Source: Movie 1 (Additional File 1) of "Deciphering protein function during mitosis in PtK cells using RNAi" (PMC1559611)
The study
The authors set up siRNA knockdown in PtK cells, rat-kangaroo (Potorous tridactylus) kidney cells that are large and flat with few, large chromosomes. They use it to test what mitotic proteins do, including MCAK, a kinesin that depolymerizes microtubules, and compare siRNA with antibody injection.

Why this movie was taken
It is the control for the MCAK siRNA movies. A PtK2 cell transfected with a control siRNA that does not target MCAK (a GFP or a luciferase sequence; which one is not stated for this movie) was filmed live. It is a single-panel, time-lapse phase contrast movie with no fluorescent marker; grey levels reflect optical density. Methods: 40x/0.60 objective, 36–37.5°C, 70–87 h after transfection, images collected every 30 s. The file has 68 frames; whether every collected image was kept is not stated. No clock or scale bar is visible in the first and last frames.

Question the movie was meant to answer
How do the chromosomes and the cell behave over time in a control-transfected cell?

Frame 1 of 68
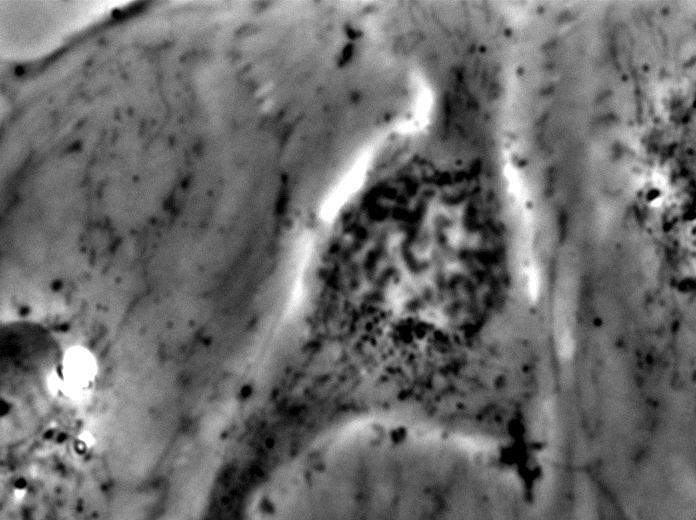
This PtK2 cell is entering mitosis, in late prophase or at about nuclear envelope breakdown. Its chromatin has condensed into thick, curved rods that are optically dense enough to show in phase contrast without a label. They still fill a broad, nucleus-shaped territory, with paler material between them, and have not gathered onto a plate. Dense granules, probably mitochondria and other vesicles, crowd the border and one side of this territory but seem largely excluded from it. I cannot resolve a continuous envelope or a clear nucleolus, so the exact stage stays open. The cell's thick, phase-bright margins beside its flat neighbours suggest partial rounding, although PtK cells stay fairly flat through division, which is why their few large chromosomes can be followed.

Normally, once the envelope opens, spindle microtubules capture kinetochores, motors and microtubule dynamics bring chromosomes to the equator, and the checkpoint delays anaphase until they are attached. Sister chromatids then separate and cytokinesis divides the cell. MCAK, by depolymerizing microtubule ends, helps correct faulty attachments and limit microtubule length. The control siRNA should leave MCAK in place, so this cell tests whether transfection and imaging alone permit normal alignment and segregation, the baseline for judging knockdown. The spindle itself is not visible here.

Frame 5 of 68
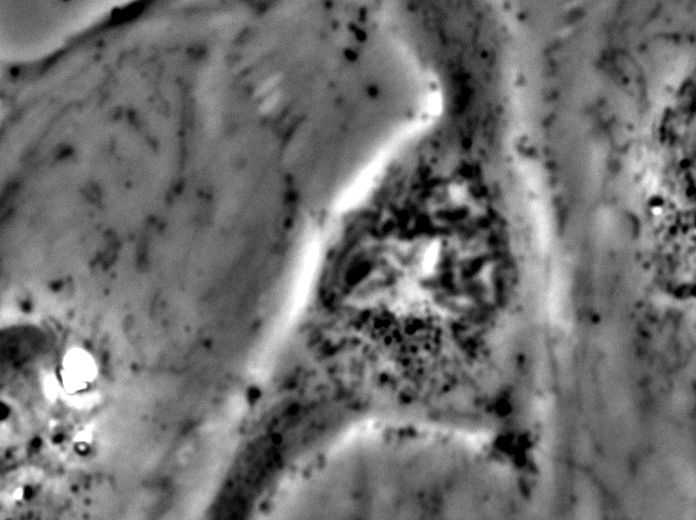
The cell has most likely broken down its nuclear envelope and entered prometaphase, with spindle microtubules now reaching the chromosomes. The condensed chromosomes, earlier spread through the nuclear territory, are being rearranged around a pale central zone that opens on the side facing the granule cluster. This zone enlarges most clearly around frame 3. By now chromosomes form a rough band along its far side, a tangle on one flank, and an isolated thick rod on the other.

The clearing is probably an aster or the beginning of the spindle, whose dense microtubules keep mitochondria and vesicles out; dense granules still crowd its edge rather than filling it. Whether it holds one pole or both cannot be told yet. Capture by dynein and kinetochore microtubules, together with pushing on the arms, could move chromosomes this way, but neither microtubules nor poles can be resolved. A small focus shift may exaggerate the clearing, though it would not explain the chromosomes' changed arrangement. They have not aligned, as expected this early, so this says nothing yet about whether attachment and correction are normal.

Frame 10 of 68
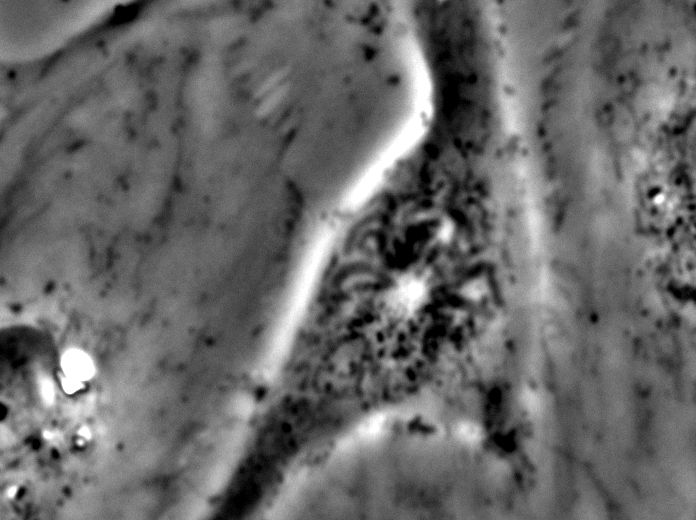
The cell is in prometaphase, with its chromosomes probably now held around a spindle pole rather than lying loose. Over about 2.5 min, if every 30 s image was kept, the broad pale zone condenses into a compact, roughly round clearing at the granule cluster's edge, and it persists. Curved chromosome arms fan around it on both flanks. Around frame 6, a dense chromosome group on its far side forms a V with its tip toward the clearing, as expected when a kinetochore is pulled poleward and the arms trail.

This geometry suggests that the clearing is one pole's aster excluding organelles, not the whole spindle. A smaller bright spot beyond the dense group could be the second pole, but it shifts and changes shape, so a gap between chromosomes or a focus effect is equally plausible. No plate has formed; if poles are still establishing bipolarity, that is ordinary early prometaphase, not a congression defect.

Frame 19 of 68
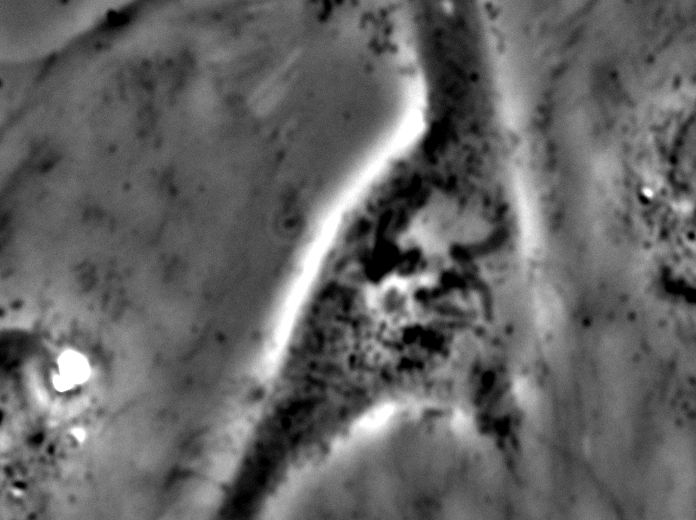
The cell now appears to have a bipolar spindle and is congressing its chromosomes toward the equator. The small bright spot beyond the dense chromosome group, which I left ambiguous, opens into a broad organelle-poor area between frames 11 and 17, making a second half-spindle the better reading. Over the same period the chromosomes that fanned around the first clearing sort into a compact mass on one flank and a group with long, curved arms on the other. By frame 19, smaller dense pieces lie between them, forming an irregular, incomplete band that separates the two clearings.

The outer group's arms trail away from the spindle, probably because kinetochores are held near its axis while microtubules and chromokinesins push the arms outward. Dense clumps behind the first clearing could be chromosomes still near that pole or clustered organelles; I cannot tell which. Alignment is therefore progressing but unfinished, about 4.5 min later if every image was kept. Continued prometaphase is expected while any kinetochores remain unattached.

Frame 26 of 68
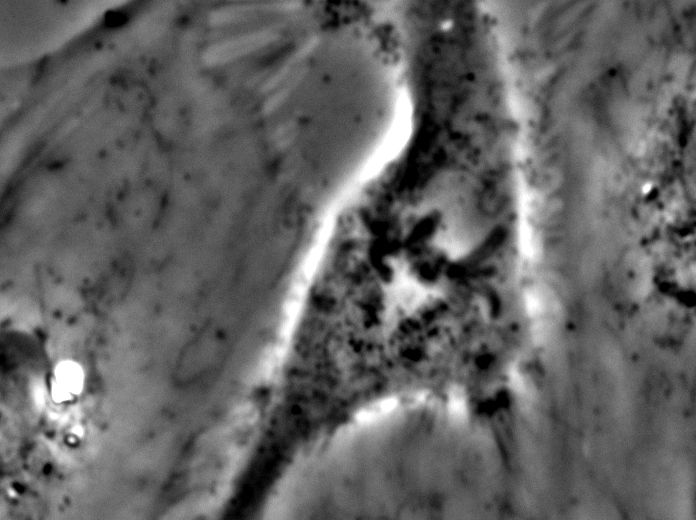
The cell is bringing its chromosomes onto a common equator and is now in late prometaphase, close to metaphase. Over about 3.5 min, if every image was kept, the two separate flank groups and the small pieces between them become one nearly continuous, slightly oblique row between the two organelle-poor half-spindles. The clearest step comes between frames 23 and 25, when dense pieces lying in the granule-side clearing join the row and leave that clearing nearly empty. They were probably late chromosomes moving toward the equator as their sister kinetochores gained attachments to both poles.

On the outer flank, a large chromosome has its bend at the row and one arm reaching toward each half-spindle, as expected when the centromere sits at the equator while the arms stay free. The clumps behind the granule-side clearing break up into scattered granules, which favours organelles over chromosomes stranded at that pole. The row is still ragged, and I see no sister separation.

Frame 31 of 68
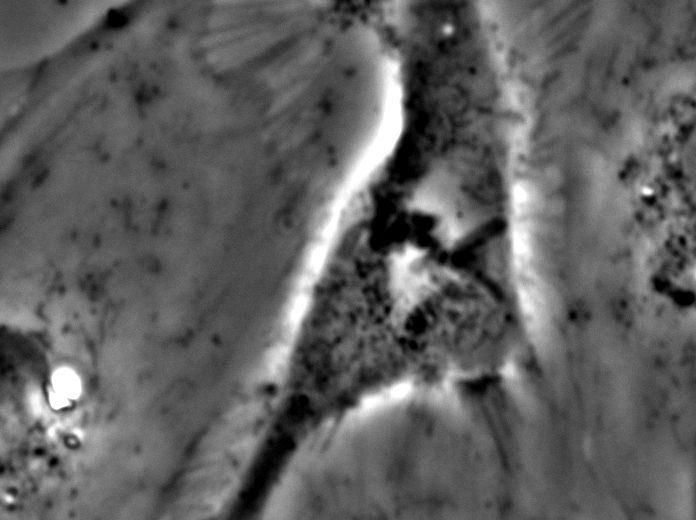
The cell has reached metaphase or is very close to it, with its chromosomes drawn into a compact oblique plate between the two half-spindles. Over about 2.5 min, if every image was kept, thick arms that projected into both organelle-poor areas at frame 26 shorten or fold back. By frames 29–30 the row is nearly continuous, probably because the sister kinetochores, now attached to both poles, hold the centromeres near the equator. A slight focus change may add to the apparent compaction.

The cell body is also rounding up. The dense corner at its broad end shrinks to a dark patch detached from the margin by about frame 29, leaving thin strands fanning beyond it, probably retraction fibres still held by old adhesions.

The outer chromosome keeps its bend at the plate, but the arm on the granule side straightens and swings outward, so both arms now splay toward the cell margin, outside the spindle. At frame 31 the plate looks less even again, which could reflect small chromosome oscillations. A dense clump behind the granule-side clearing varies between frames, so I favour organelles but cannot exclude a chromosome near that pole. Sisters show no separation; checkpoint status is not visible.

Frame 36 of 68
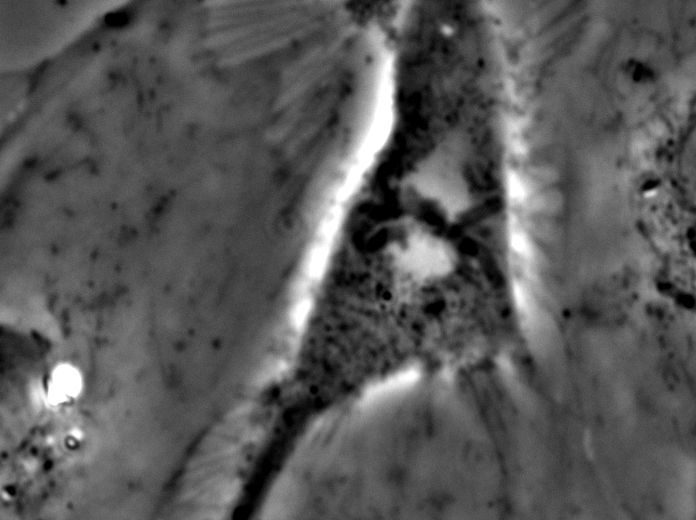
The cell is now in metaphase, holding its chromosomes in a tighter plate while the whole spindle travels. Over about 2.5 min, if every image was kept, both half-spindle clearings move toward the cell's narrow end by roughly a quarter of the distance between them, with that distance almost unchanged, so the spindle shifts as a unit. Cortical dynein pulling on astral microtubules is a likely cause, with retraction of the broad end as another; neither force is visible.

Within the plate, at frame 32 dense pieces protrude into the granule-side half-spindle and a gap opens beside the outer chromosome. By frames 34–35 that half-spindle is clear and the chromosomes form a narrow, continuous row. Paired kinetochores are probably shifting back and forth as their microtubules grow and shorten, while opposing pulls keep them near the equator. At frame 36 the inner part of the row looks looser again, partly perhaps through focus.

The arms lie mainly outside the spindle: those on the inner flank curl into a loop, while the outer chromosome keeps its bend at the plate. Its two arms look briefly disconnected around frames 32–33 and then meet again, so this is not sister separation. I see no anaphase yet, and a pause while the last kinetochores gain proper attachment is expected.

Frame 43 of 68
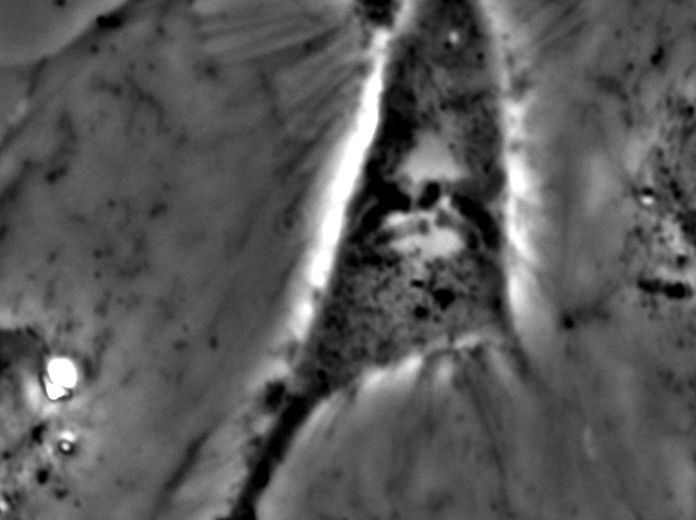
The cell is still in metaphase, and its whole spindle turns while it keeps moving toward the cell's narrow end. Over about 3.5 min, if every image was kept, the line joining the two half-spindles swings by roughly 10° toward the cell's long axis, and the oblique row becomes more nearly perpendicular to that axis. Because both half-spindles take part, chromosome movements within the plate alone do not explain the turn. Cortical motors pulling on astral microtubules are a likely cause; in flat HeLa cells, spindle movements that align with the long axis depend on microtubules and the cortical protein LGN (PMC7521479).

The outer chromosome's arm that splayed toward the cell margin through frame 38 is no longer held out by frame 41; the outer end now curves back alongside the granule-side half-spindle, showing how freely arms move while centromeres stay near the equator.

The row is most continuous at frames 40–41, then loosens into separate dense pieces. From frame 42 a thin grey strand lies in the granule-side half-spindle with a pale gap behind it, and curved arms on the outer flank look doubled. Sister arms may be resolving along their length while their centromeres stay joined, or chromosomes may lie at another focal depth. The far half-spindle stays clear, so there are not two matching sets and this is not anaphase.

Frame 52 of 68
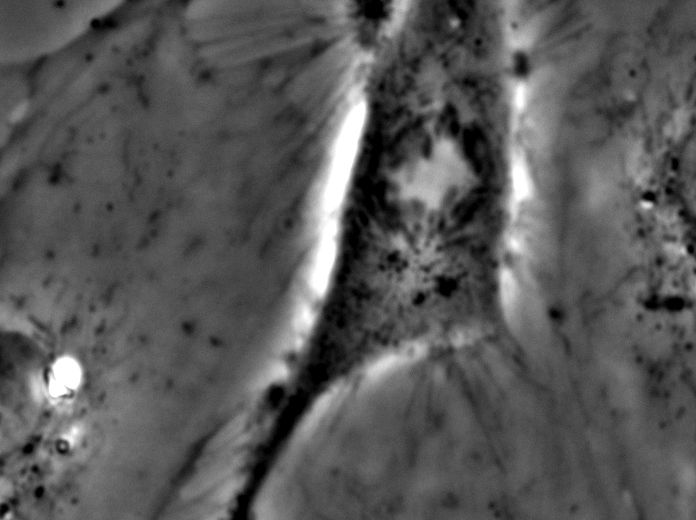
The cell has entered anaphase and separated its sister chromatids. The plate first tightens into a straight, dense row at frames 45–46 while the grey strand disappears. The row still stands at frame 47, its centre breaks up at frame 48, it has split by frame 49, and by frames 51–52 two opposed sets face each other across a new clearing. This abrupt, chromosome-wide release fits checkpoint satisfaction followed by APC/C activation and separase cutting cohesin, though none of these is visible.

Shortening kinetochore microtubules probably draw the centromeres poleward while the arms trail, giving each set its splayed, curved shape. The sets have begun to fill the half-spindle clearings but are still some way from the poles, and the new central clearing is the interzone. Some arms still project into it, but I see no chromosome stranded there. Granules now radiate around the granule-side pole, probably along astral microtubules. Spindle elongation is uncertain, and no cleavage furrow is evident.

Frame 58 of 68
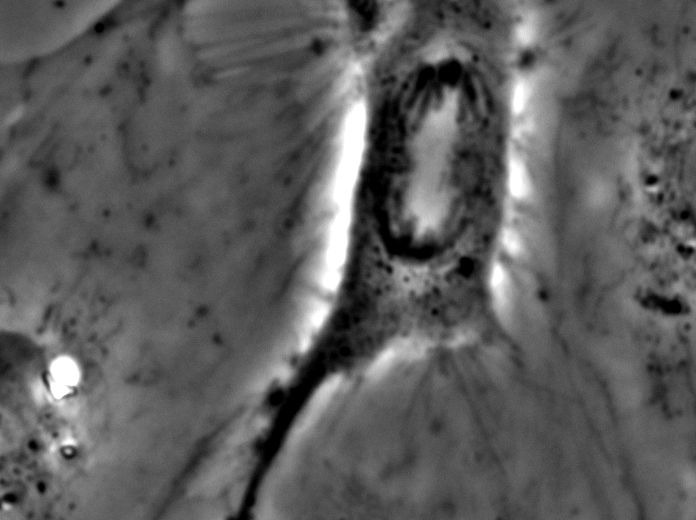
The cell is in mid-to-late anaphase, carrying its two chromosome sets farther apart along its long axis. Over about 3 min, if every image was kept, the distance between the sets grows about 1.8-fold, while the chromosome-free interzone lengthens and narrows. The far set covers about twice the distance of the granule-side set, because the midpoint between them also moves toward the narrow end: the spindle is still being carried that way while it pulls the sisters apart.

The sets travel with their leading ends gathered and their arms trailing, as expected when kinetochores lead. By frames 57–58 the granule-side set has closed into a dense, curved bar, while the other still trails finger-like arms from a compact cap. Anaphase A probably continues, but the pale polar regions also seem to shift outward, suggesting spindle elongation (anaphase B) through interzonal microtubule sliding and cortical pulling. I see no lagging chromosome or bridge, which fits normal segregation. The dense clump behind the granule-side set remains separate from it, again favouring organelles. The cell's sides show no clear furrow, so cytokinesis has not visibly begun.

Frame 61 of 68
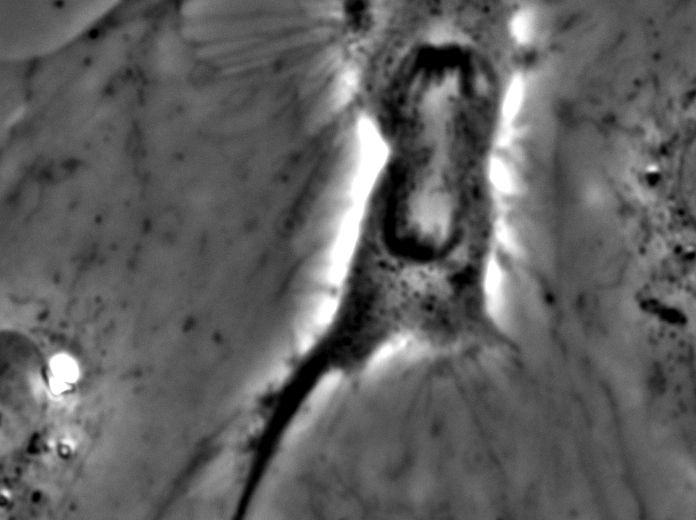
The cell has begun cytokinesis while its chromosomes are still finishing anaphase. Its margin is smooth at frame 59, bends inward on one side at frame 60, and forms a sharp notch by frame 61, with only a shallow indentation opposite. The notch lies about midway between the two chromosome sets, as expected if the spindle midzone and astral microtubules position active RhoA, which builds a contractile actomyosin ring. Uneven ingression could reflect an off-centre spindle or different adhesion to neighbours; neither the ring nor its regulators are visible.

The interzone also pinches at this level by frame 61 as granular cytoplasm closes in, probably because the furrow is starting to compress the midzone. The far set moves outward and packs into a dense bar with short trailing arms, while the granule-side set hardly moves, so the remaining separation is one-sided. On the notched side a dense band reaches from the granule-side set almost to the furrow; it could be a long trailing arm or dense cytoplasm. No chromatin appears to span the interzone, consistent with clean segregation.

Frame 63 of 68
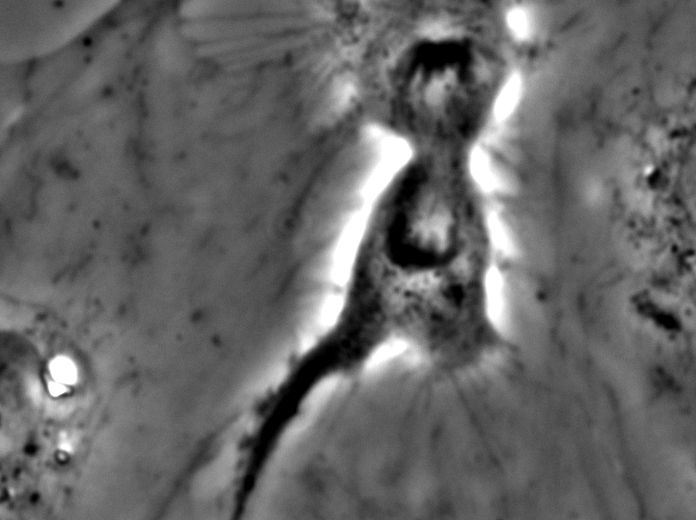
The contractile ring is now driving rapid cytokinesis from both sides. Over about 1 min, if every image was kept, the bridge between the future daughters narrows to a little over half its frame 61 width. The initially shallow side now moves inward about as far as the notched side, so the earlier asymmetry was largely a difference in when ingression began. Actomyosin contraction is the likely force, though the ring is not visible.

As the furrow closes, the granule-side daughter's outer margin, previously concave, starts to bulge outward over its retraction fibres. Cytoplasm squeezed from the equator, a softer polar cortex or early respreading could each do this.

The furrow splits the interzone into two pale pockets, one beside each chromosome set, with greyer material crossing the neck. That material probably includes midzone microtubules being compacted into a bundle, plus cytoplasm.

The chromosome sets move only about 5% farther apart, so the fast poleward movement is over. The dense band on the notched side still runs from the granule-side set almost to the furrow. It remains ambiguous between a long trailing arm and dense cytoplasm, but I see no chromatin bridge spanning the neck.

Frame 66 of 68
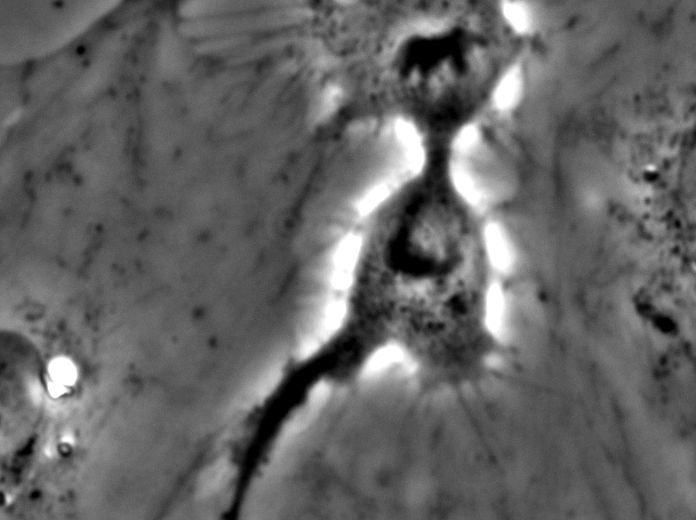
The contractile ring has closed most of the remaining connection between the daughters. Over about 1.5 min, if every image was kept, the bridge narrows to less than half its frame 63 width and changes from a broad waist into a short, narrow neck. The last step is smaller than the earlier ones, perhaps because the ring is meeting resistance from the compacting midzone microtubules. These are probably being bundled toward a midbody, but I see no distinct one, and the daughters remain joined.

The dense band beside the granule-side set retracts from the furrow as the ring closes, which favours a trailing chromosome arm drawn in toward its set, although dense cytoplasm is still possible. I see no chromatin spanning the neck. Both sets stay condensed but move a further 10% or so apart, each now shifting outward by a similar amount. The granule-side daughter's outer margin also advances, so whole daughters may be moving apart or spreading, rather than chromosomes still being pulled to poles. The far set's trailing arms shorten, and greyer cytoplasm fills the pale pockets as interzonal organization probably breaks down. This fits early telophase, without visible nuclear re-formation.

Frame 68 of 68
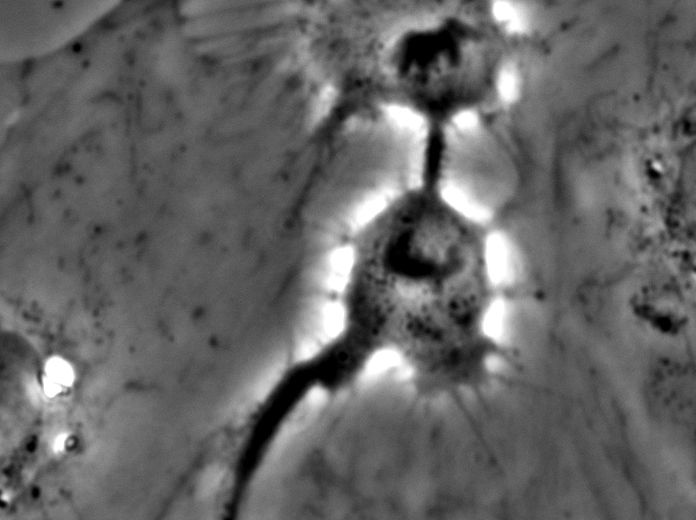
The daughters are now joined by a slender intercellular bridge as ring contraction nears its end. Over about 1 min, if every image was kept, the short neck narrows to roughly 70% of its frame 66 width and lengthens into a straight, nearly parallel-sided stalk. The lengthening probably reflects cytoplasm being squeezed into the daughters as their facing margins draw back, while the two chromosome sets are carried about 6% farther apart. The stalk also becomes optically denser, as expected if midzone microtubules are packed into a bundle, although no distinct midbody is visible and abscission has not occurred.

The dense band beside the granule-side set shortens further, leaving only a small dark spot near the bridge. Greyer cytoplasm separates the stalk from both sets, so a chromatin bridge is unlikely, though phase contrast could miss a thin strand. The dense clump behind the granule-side set looks resolved into separate granules, which supports organelles rather than a lost chromosome. Both sets stay condensed, without visible nuclear re-formation.

This control-transfected cell therefore aligned its chromosomes, separated them without an evident laggard and nearly completed cytokinesis within about 34 min of filming, giving a baseline for MCAK knockdown.

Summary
A mitotic spindle aligns paired chromatids, separates them and positions the furrow that divides the cell. This unlabelled PtK2 cell began with condensed chromatin filling a nucleus-shaped territory, at late prophase or nuclear envelope breakdown. Times assume every 30 s image was kept. Within about 2 min the chromosomes were rearranging around an organelle-poor clearing. By 9 min (frame 19) two clearings, probably half-spindles, flanked an incomplete band. Chromosomes joined a nearly continuous row by 12.5 min and a compact plate by about 15 min (frame 31). The plate kept shifting within a spindle that turned toward the cell's long axis and travelled toward its narrow end. Sisters separated between 23 and 24 min (frames 47–49) and moved apart along the cell's long axis. A furrow appeared at 29.5 min (frame 60), probably driven by actomyosin. By 33.5 min (frame 68) a slender, optically dense bridge joined daughters whose chromosomes were still condensed. Microtubules, kinetochores, checkpoint activity and the contractile ring were inferred, not seen.

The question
The movie answers this clearly for visible behaviour in one cell. The control-transfected cell congressed its chromosomes (frames 10–31), held a moving metaphase plate (31–47), separated its sisters abruptly (47–49), carried them apart without an evident laggard (52–61) and nearly completed cytokinesis (60–68). Mitosis therefore proceeded in an orderly way despite transfection and imaging. It answers only partly as a baseline: attachment errors, MCAK level and microtubule length are invisible, phase contrast could miss a thin bridge, and the start of mitosis, abscission and nuclear re-formation lie outside the film. One cell also gives no range: the paper's IgG-injected control needs about 70 images from apparent envelope breakdown to anaphase against about 45 here, if both were kept at the same interval. The movie cannot show what MCAK loss does.

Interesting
First, from about frame 20 to frame 47 the whole spindle moves steadily toward the cell's narrow end at nearly constant length, and between frames 31 and 47 its axis turns by roughly 20° toward the cell's long axis. The broad end retracts meanwhile, leaving fine fibres. Retraction or adhesive fibres might guide this, but in flat HeLa cells spindle movement can instead arise from chromatin signals patterning cortical motors (PMC7521479). I am confident of the movement, not its cause; micropatterned adhesion, laser-cutting fibres or dynein inhibition could test it.

Second, anaphase looks lopsided: the far chromosome set travels about twice as far as the other between frames 52 and 58, and alone between 58 and 61. The midpoint between the sets keeps drifting toward the narrow end and stops at about frame 61, so continued spindle movement probably explains much of this. After that both sets move outward about equally as the daughters part. The furrow also starts on one side (frames 60–61); an off-centre midzone or unequal adhesion could explain that. Its cause is uncertain, and imaging labelled RhoA, myosin and spindle poles in many cells would help.

Third, coarse granules begin concentrated behind one pole, but by metaphase granular cytoplasm lies beyond both half-spindles, and at frame 68 both daughters contain granules. Only one dense clump stays with the granule-side daughter. Organelles may therefore be redistributed during mitosis rather than inherited by one daughter. Confidence is low, because granule identity is unknown, focus varies and the far daughter reaches the field's edge. Mitochondrial and lysosomal dyes with whole-cell 3D imaging could measure it.

